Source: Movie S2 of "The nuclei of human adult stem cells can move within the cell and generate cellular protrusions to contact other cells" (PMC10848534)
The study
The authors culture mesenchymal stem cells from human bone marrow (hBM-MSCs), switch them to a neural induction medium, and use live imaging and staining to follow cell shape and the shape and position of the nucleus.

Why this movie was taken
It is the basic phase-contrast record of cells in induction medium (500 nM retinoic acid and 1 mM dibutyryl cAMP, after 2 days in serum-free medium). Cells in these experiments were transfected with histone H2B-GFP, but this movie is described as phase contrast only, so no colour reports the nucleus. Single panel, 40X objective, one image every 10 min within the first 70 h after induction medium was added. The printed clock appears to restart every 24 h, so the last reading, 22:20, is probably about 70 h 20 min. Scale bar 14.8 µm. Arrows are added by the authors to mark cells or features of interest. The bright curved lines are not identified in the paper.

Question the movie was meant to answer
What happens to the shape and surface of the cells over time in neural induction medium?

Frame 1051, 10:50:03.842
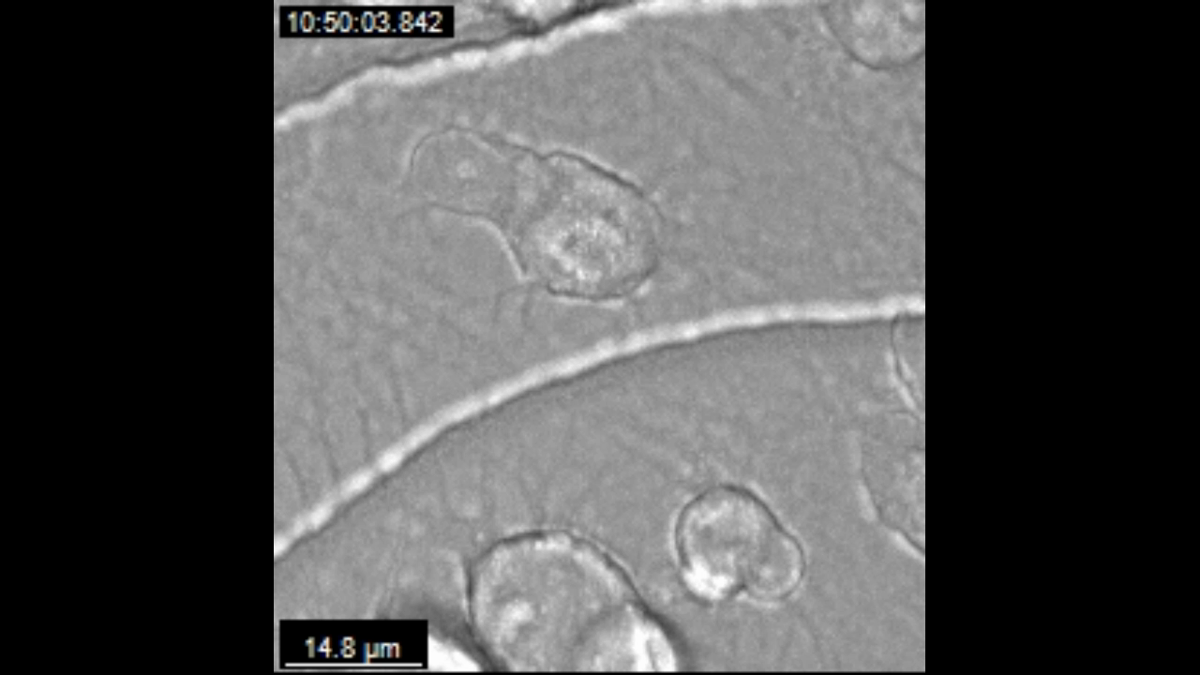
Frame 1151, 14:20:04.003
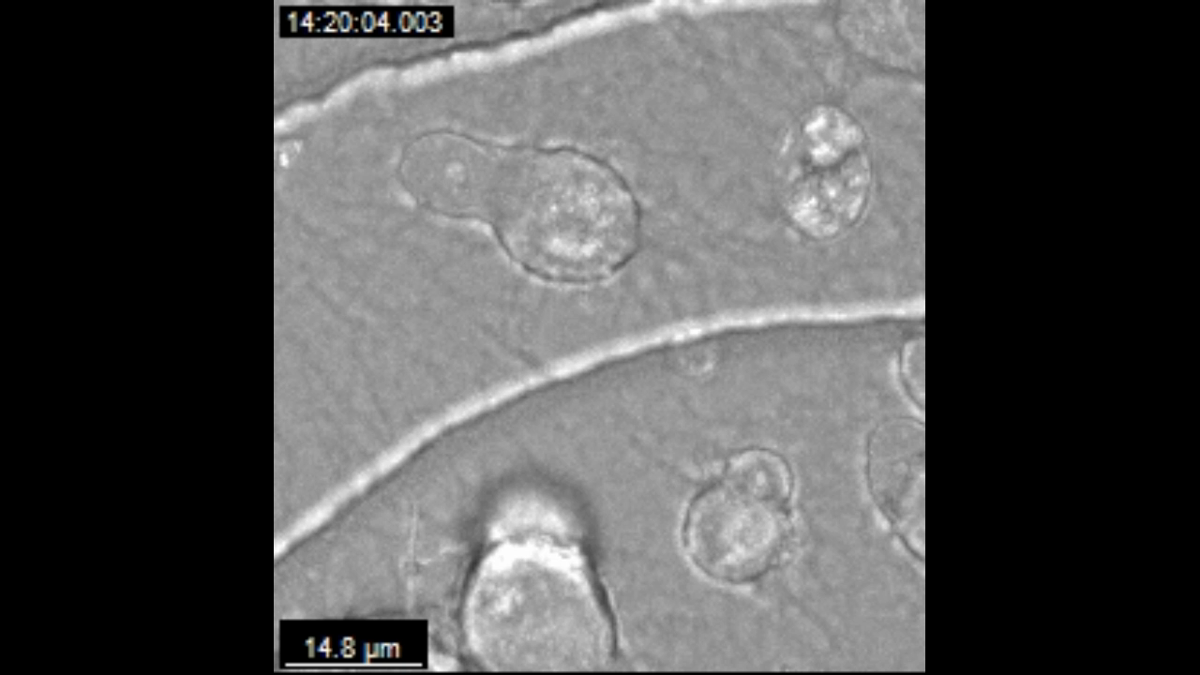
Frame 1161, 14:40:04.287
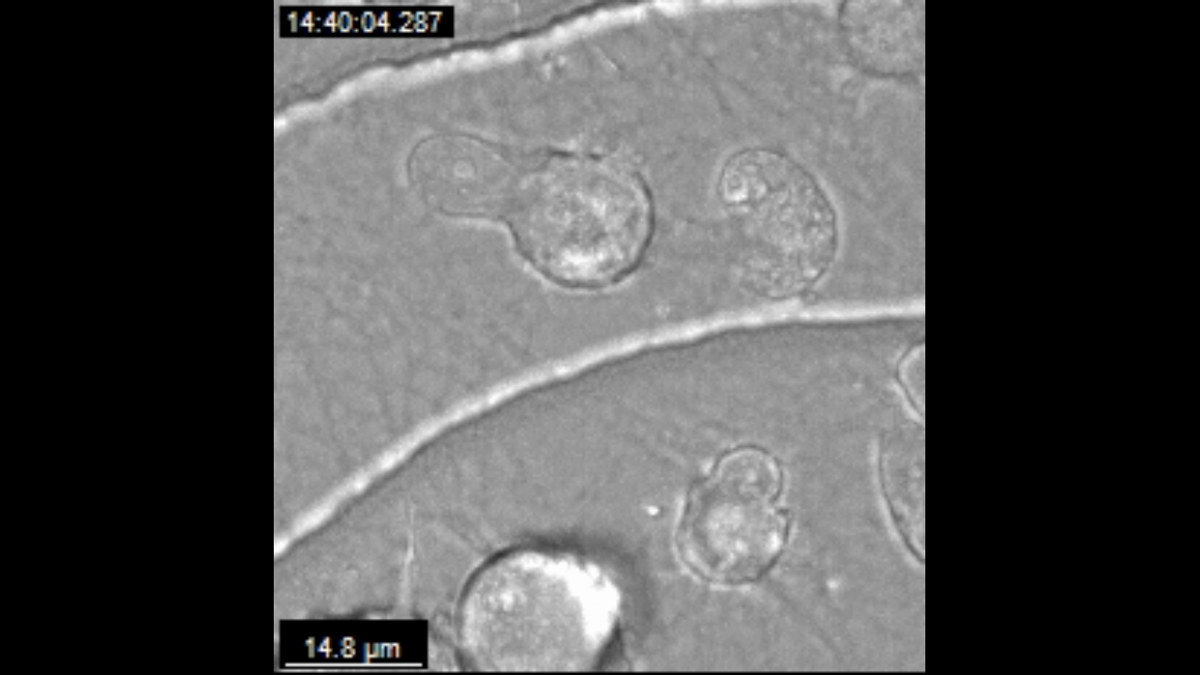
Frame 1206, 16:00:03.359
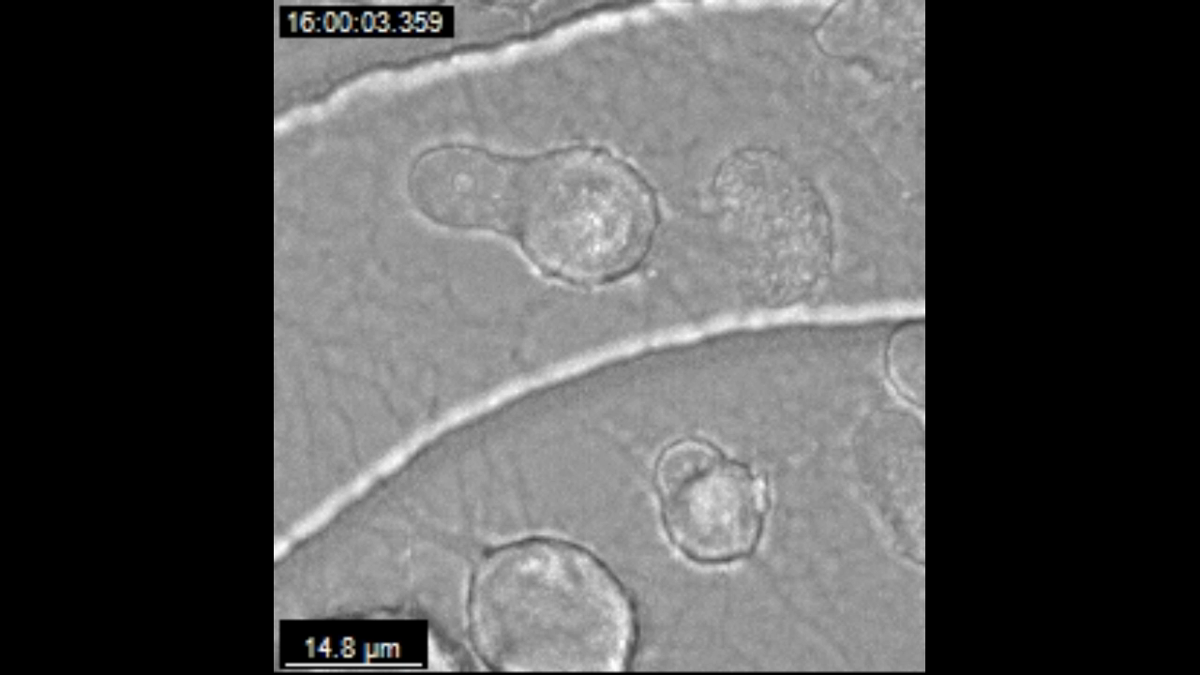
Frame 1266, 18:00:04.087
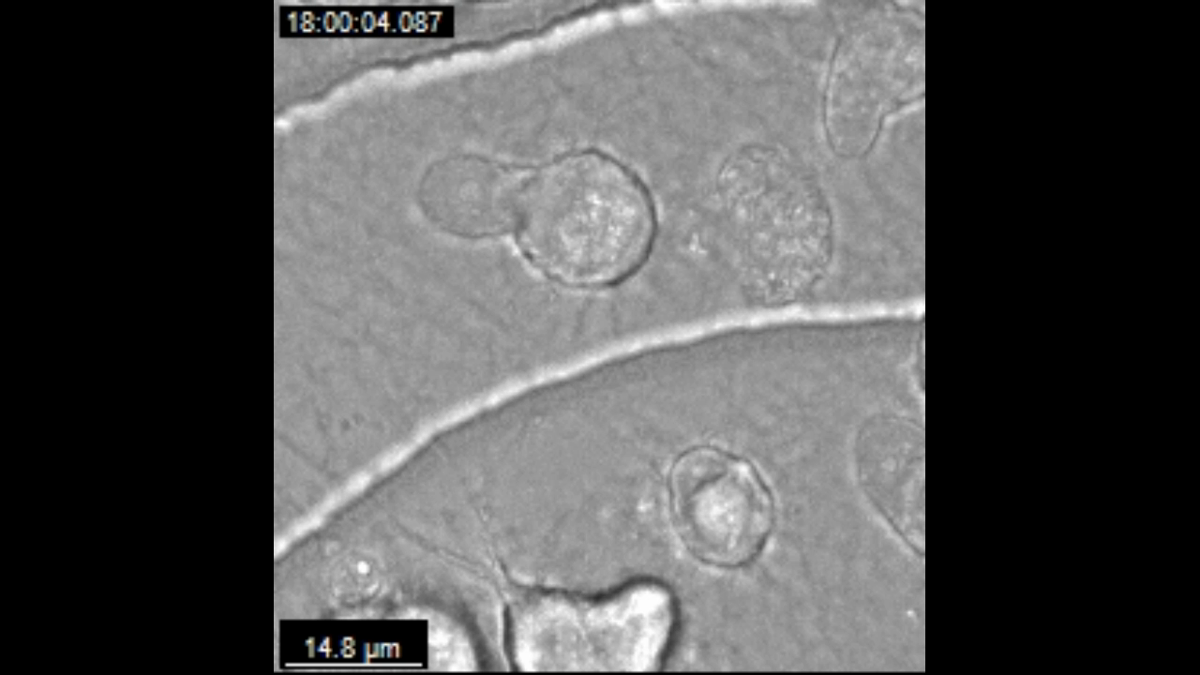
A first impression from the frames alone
The smaller cell's lobe circles in one direction for about 20 h, nearly two turns, slowing in the second. Seen: the lobes progress in one rotational sense from about 28 to 35 h (nearly a turn in about 7 h). From about 35 to 48 h the lobe passes in the same sense through most of a second turn, taking about 13 h. The notes record these steps separately but do not point out the constant handedness or the slowing. Established: blebs in other cells usually last minutes, and circling blebs in embryonic cells run round in minutes, so this is far slower; nuclei in fibroblast-like cells can rotate under microtubule motors. Inference: a slow, persistent torque on the nucleus or a slow travelling zone of weak cortex. Random remodelling would be expected to reverse. Caveat: two lobes coexist at times (about 28 to 34 h and near 46 h), so identity could switch.

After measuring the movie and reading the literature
Lobed nucleus probably turns nearly twice inside cell
In one rounded human stem cell a bulge, most likely pushed out by the nucleus, travels almost two full turns in the same direction over about 18 hours, more slowly in the second turn, and then makes no further net turns for the last day of the film.

The first reader saw a lobe of the smaller cell circle in one direction for nearly two turns. The pixels support this in one of the two cells followed in this movie, with corrections.

Not testable here: there is no nuclear label, no depth information and no drug treatment, so the identity of the lobes and the force that turns them remain inferred.

Viewing all 10-minute images, one lobe can be followed almost without a break. Its hand-marked angle advances 694 degrees anticlockwise between 27.2 and 45.0 h. The first turn takes 6.5 h and the next 334 degrees take 11.3 h. There are 46 clear forward steps and 8 back, and the largest back-step is 25 degrees. A separate rotational correlation gives about 570 degrees over much the same time, then a reversal, and no net rotation at 50-70 h. Against it, the method also reports inner rotation in the larger cell, whose lobe stays still, so it only supports the hand tracking.

The bout lasts about 18 h and not 20. At 45 h the lobe stops and backs up, and what looks like continued travel to 48 h is the other lobe.

What turns? A second lobe keeps its spacing during most of the first turn and a bright needle goes round in the same sense, while the process at lower right stays in place. This fits turning contents better than a moving weak patch of cortex; rolling of the body under fixed fibres cannot be ruled out. The authors attribute this cell's protrusions to nuclear movement. In their labelled movies the nucleus circles one way: about 460 degrees in S4 and 290 degrees early in S6, and one circuit in about 11 h in S5. Those three go clockwise, this one anticlockwise. S6 also nearly stops, but S4 speeds up and S5 is still turning at the end, so a bout with a halt is seen in 2 of 4 circling cells. In S2, tilting in depth may exaggerate the slowing.

Nearest in print, the group's earlier paper says a kidney-shaped nucleus moves rapidly around the cell, and in Caco-2 cells nucleus and cytoplasm rotate together at about 50 degrees per hour, dependent on myosin. The source paper pictures circuits in Fig. S3 but, in the passages read, does not count turns or report persistence or arrest. The finding is real, adds numbers for one cell, and is a new case of a known kind. Tracking every H2B cell for angle, duration and sense would decide whether such bouts are general.

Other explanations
1. Travelling zone of weak cortex (circling bleb): ~8%. For: no nuclear label here. Against: an inner spot travels with the lobe, lobes persist for hours, the needle circulates, H2B circuits occur in sister movies.
2. Whole cell rolls under fixed fibres: ~13%. For: the whole-cell image correlation rotates and 2D phase contrast cannot exclude it. Against: the lower-right process keeps its place; the authors make the same argument in other cells.
3. Random remodelling or switch of lobe identity mimicking rotation: ~4% for 27-45 h (46 forward, 8 back), but true for the first reader's final 45-48 h.
4. Drift, repeated images or correlation bias: unlikely as the cause; repeats were removed, background gives -24 deg, the late cell -4 deg. The +196/+236 deg inner signal in the larger cell remains unexplained.

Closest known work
PMC9712539 (opened by passages), nearest: same group and cell type; a kidney-shaped nucleus 'began to move rapidly around the cell' and moving lobed nuclei make transient protrusions. Same behaviour; no turn count, persistence or stop in the passages read.
PMC10848534 (source, opened): same movie; circuits pictured, not measured as turns.
PMC12387757 (opened by passages): single Caco-2 cells; nucleus and cytoplasm rotate together at about 50 deg/h for more than 8 h, mostly suppressed by blebbistatin. Similar rate to turn 1 here; differs in being spread epithelial cells with a mostly clockwise sense and no lobes described.
PMC8187441 (opened by passages): transient nuclear lobulation in hBMSCs; no rotation in the passages returned.
Left as new: the numbers for this cell (1.9 turns in 18 h, then a halt).

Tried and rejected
Two automatic outline methods lost the lobes or were cut by the search disk and were discarded; a check returned nothing. The automatic needle finder gave many false hits, so needle positions are by eye. The rotational correlation gave +236 deg, +196 deg inner and -36 deg wide in the larger cell, so it is not used alone. The S4 'all frames' total of -697 deg was not used, because one fixed centre is doubtful early on. S5 angles near frames 101-126 are unreliable because the centroid falls close to the centre. The S6 two-lobed axis cannot tell which lobe leads. A shared handedness was considered and fails (3 clockwise, 1 anticlockwise); slowing as a general feature also fails (S4, S5).

